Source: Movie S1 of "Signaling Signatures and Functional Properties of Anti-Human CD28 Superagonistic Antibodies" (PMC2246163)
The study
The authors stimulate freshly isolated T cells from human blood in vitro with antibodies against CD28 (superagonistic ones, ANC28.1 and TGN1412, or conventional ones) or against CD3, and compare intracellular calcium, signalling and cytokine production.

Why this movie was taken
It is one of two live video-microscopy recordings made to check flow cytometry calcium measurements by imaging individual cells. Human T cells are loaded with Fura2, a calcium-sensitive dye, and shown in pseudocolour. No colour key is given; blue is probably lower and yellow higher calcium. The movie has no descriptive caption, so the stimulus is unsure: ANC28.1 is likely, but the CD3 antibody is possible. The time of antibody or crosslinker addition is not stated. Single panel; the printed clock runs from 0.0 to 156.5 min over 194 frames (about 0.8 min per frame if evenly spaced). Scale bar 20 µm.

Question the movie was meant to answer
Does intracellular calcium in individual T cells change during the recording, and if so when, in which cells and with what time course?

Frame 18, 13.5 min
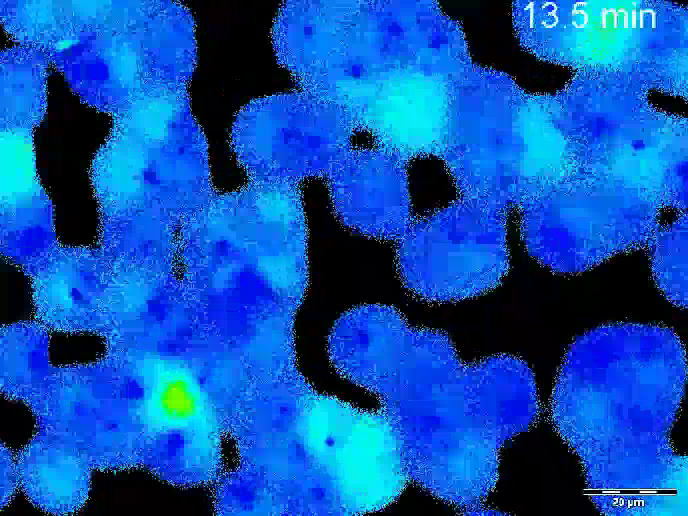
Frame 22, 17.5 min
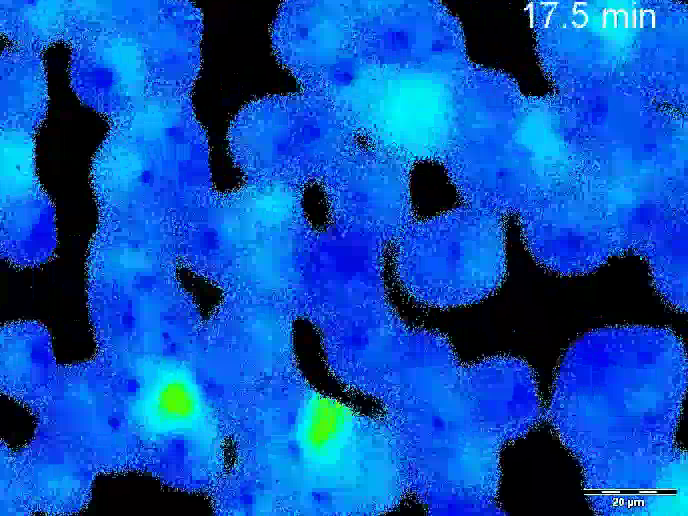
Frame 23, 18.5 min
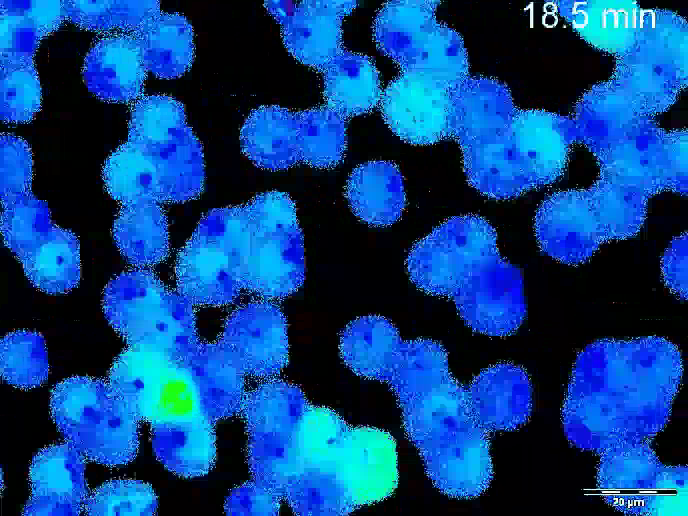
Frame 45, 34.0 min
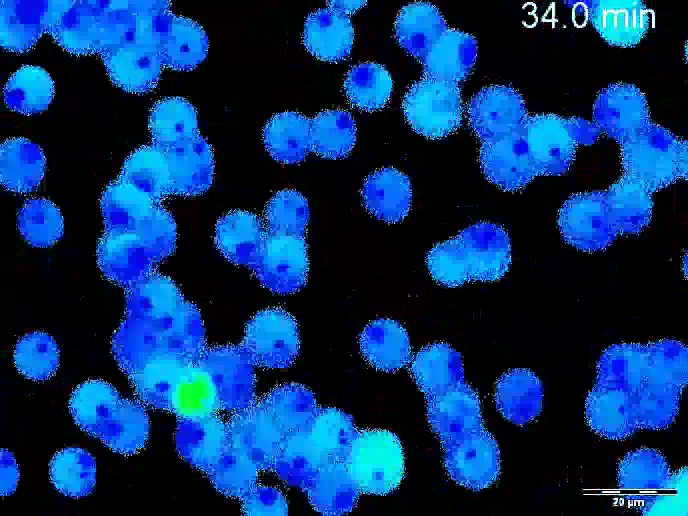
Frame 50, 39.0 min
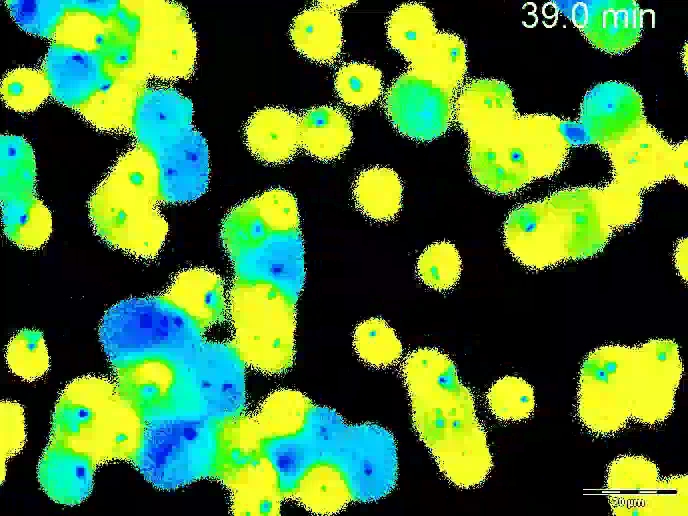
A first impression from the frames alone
T cells already active before 37 min seem blunted in the first shared surge. Seen: at 39.0 min most cells read at the top of the scale, but several low or intermediate cells lie where cells spiked or held plateaus earlier. The upper-central cell raised at 7.5-18.5 min reads intermediate, the left-margin and upper-right edge positions are only partly raised, part of the lower-central pair stays low, and the plateau cell's position is low to intermediate. Inference: earlier signalling may leave a cell refractory through partly empty stores, IP3 receptor or Orai1 feedback, or receptor loss. Alternatively, the active cells are a different or damaged subset. The notes describe non-responders but do not link them to history. Caution: some blunted cells, such as one in the upper-left chain, were quiet before, identities come from position, and one time point could catch late responders.

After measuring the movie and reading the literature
Already-flickering T cells miss the shared calcium surge
In one film of human T cells, all six cell positions (6 of 6) whose calcium flared in the first half hour fell short of the calcium surge at 38-42 minutes, against 7 of 50 quiet cells, but the film cannot say whether the earlier flares caused this or mark a different kind of cell, and two of the six rose later.

Limits first. There is no second recording of this event, the six cells could not be followed to the late field-wide rise, and neither calcium stores nor cell identity can be measured. The claim therefore covers six cells at five sites in one field.

When most T cells here suddenly raised their calcium at 38-41 min, a handful did not. The first reader noticed that these tended to be cells that had flared earlier, and the pixels bear this out.

I marked cells on the sharpest frame before the surge and followed the colour at each position through frames 1-70. Six had clear earlier activity. Between 38 and 42 min all six stayed at about half scale or below, while the quiet cells' median reached the top; 7 of 50 quiet cells also failed (p=5e-5). Some quiet cells were merely late, reaching yellow at 40 min. The difference is partly one of timing: one active cell rose by frame 62 and another position at frame 69, leaving 4 of 6 low (p=0.011). The plateau cell is ambiguous because a bright crescent lies beside it at 39 min; without it the count is 5 of 5.

Crowding is the obvious confound. Five of the six had fully responding neighbours, and permuting labels among nearest neighbours gave p=0.0001. General loss of dye is unlikely, because the field turns yellow after 125 min.

The cause is untested. Store depletion or feedback should scale with activity, yet among quiet cells earlier calcium did not predict response, and two active cells had their main rises about 20 min before. However, neither is securely shown to have returned to rest, and small bumps in three cells fit partial desensitisation. I lean towards a distinct minority: tonically signalling, CD28-low, damaged or non-T cells surviving negative selection (method). Dark-spot and size measurements did not settle this.

In the passages I read, the source paper uses the movie only to confirm flow cytometry; Figs 2, 3, S1 and S2 follow no single cells. It reports that TCR down-modulation or CD3 antibody suppresses the superagonist response. The nearest outside result is high basal calcium without further TCR-induced rise in miR-150-deficient mouse CD8 cells. Weaker early signalling in strongly self-reactive cells and basal fluctuations in naive cells are also known. What remains new is the pairing within the same human cells: a real pattern in this movie, and a lead rather than a rule.

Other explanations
1. True refractoriness caused by the earlier activity (partly empty stores, receptor or channel feedback), about 30%. For: the tight association; 43's plateau was falling into the surge; small bumps in 12, 31 and 67; later rise of 67 could be recovery. Against: main activity of 12 and 31 some 20 min earlier; no graded relation among quiet cells, although their range is narrow. Untestable here: stores cannot be read.

2. Location, crowding or antibody access, about 10%. For: most quiet non-responders sit in clusters; 43 lies in such a patch; crowding tends to go with a lower surge (rho -0.24, p=0.067). Against: association survives crowding-matched and nearest-neighbour permutations.

3. Chance, selection after the fact, or mistracking, about 10%. For: six hand-marked cells, 43 ambiguous, 31 and 67 at edges. Against: without 43 it is still 5/5 versus 7/50.

4. Sampling gap, late response or display effect, about 5%. For: 67, and possibly 53, rise after frame 55. Against: none of six peaks by 42 min, whereas quiet late responders were caught. Saturation cannot lower a cell; blur could trim a peak, but neighbours in the same clusters reach yellow.

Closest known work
Nearest: PMC5453935 (opened). Mouse naive CD8 T cells lacking miR-150 have high basal calcium that TCR stimulation does not raise further, with an anergy-like programme. Same: high resting calcium goes with no further rise. Differs: mutant, mouse, not spontaneous spikes tracked in individual normal cells. Left as new: pairing spontaneous activity and surge response in the same human T cells, 6 cells in one field.

PMC5114568 (opened): high-CD5 (strongly self-reactive) CD8 T cells have lower short-term TCR sensitivity. Same: self-signalling history goes with weaker early response. Differs: sorted by marker; no calcium-spike result in the passages returned.

PMC6288997 (opened): naive mouse CD4 T cells show basal calcium fluctuations, raised by TCR or CD28 engagement. In the passages read, prior activity is not related to each cell's later response.

PMC9942117 (opened, no match for refractory; abstract): repeated calcium pulses add up for NFAT. Opposite direction, different readout.

PMC5451127 (abstract only): high-CD5 naive helper T cells have increased calcium signalling, which points the other way.

PMC2246163 (source, opened): TCR down-modulation or CD3 stimulation suppresses the superagonist response, in populations.

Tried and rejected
Watershed segmentation of frame 46 merged clustered cells and was replaced by hand-marked centres. A graded history-response relation among quiet cells was not found. Crowding did not explain the association. Dark-spot fraction as a marker of another cell type: nominal p=0.012, but confounded by the ratio itself, and contrast p=0.19. Cell size: too few measurable cells. S2 as a control: no shared surge. Cell 42 was dropped as probable halo from 43. An earlier claim that cells had fully returned to rest before the surge was withdrawn: 12 was still slightly raised and 31 read 0.25 at 37 min. Following the six to the late field-wide rise was not attempted because cells move and clusters reform.

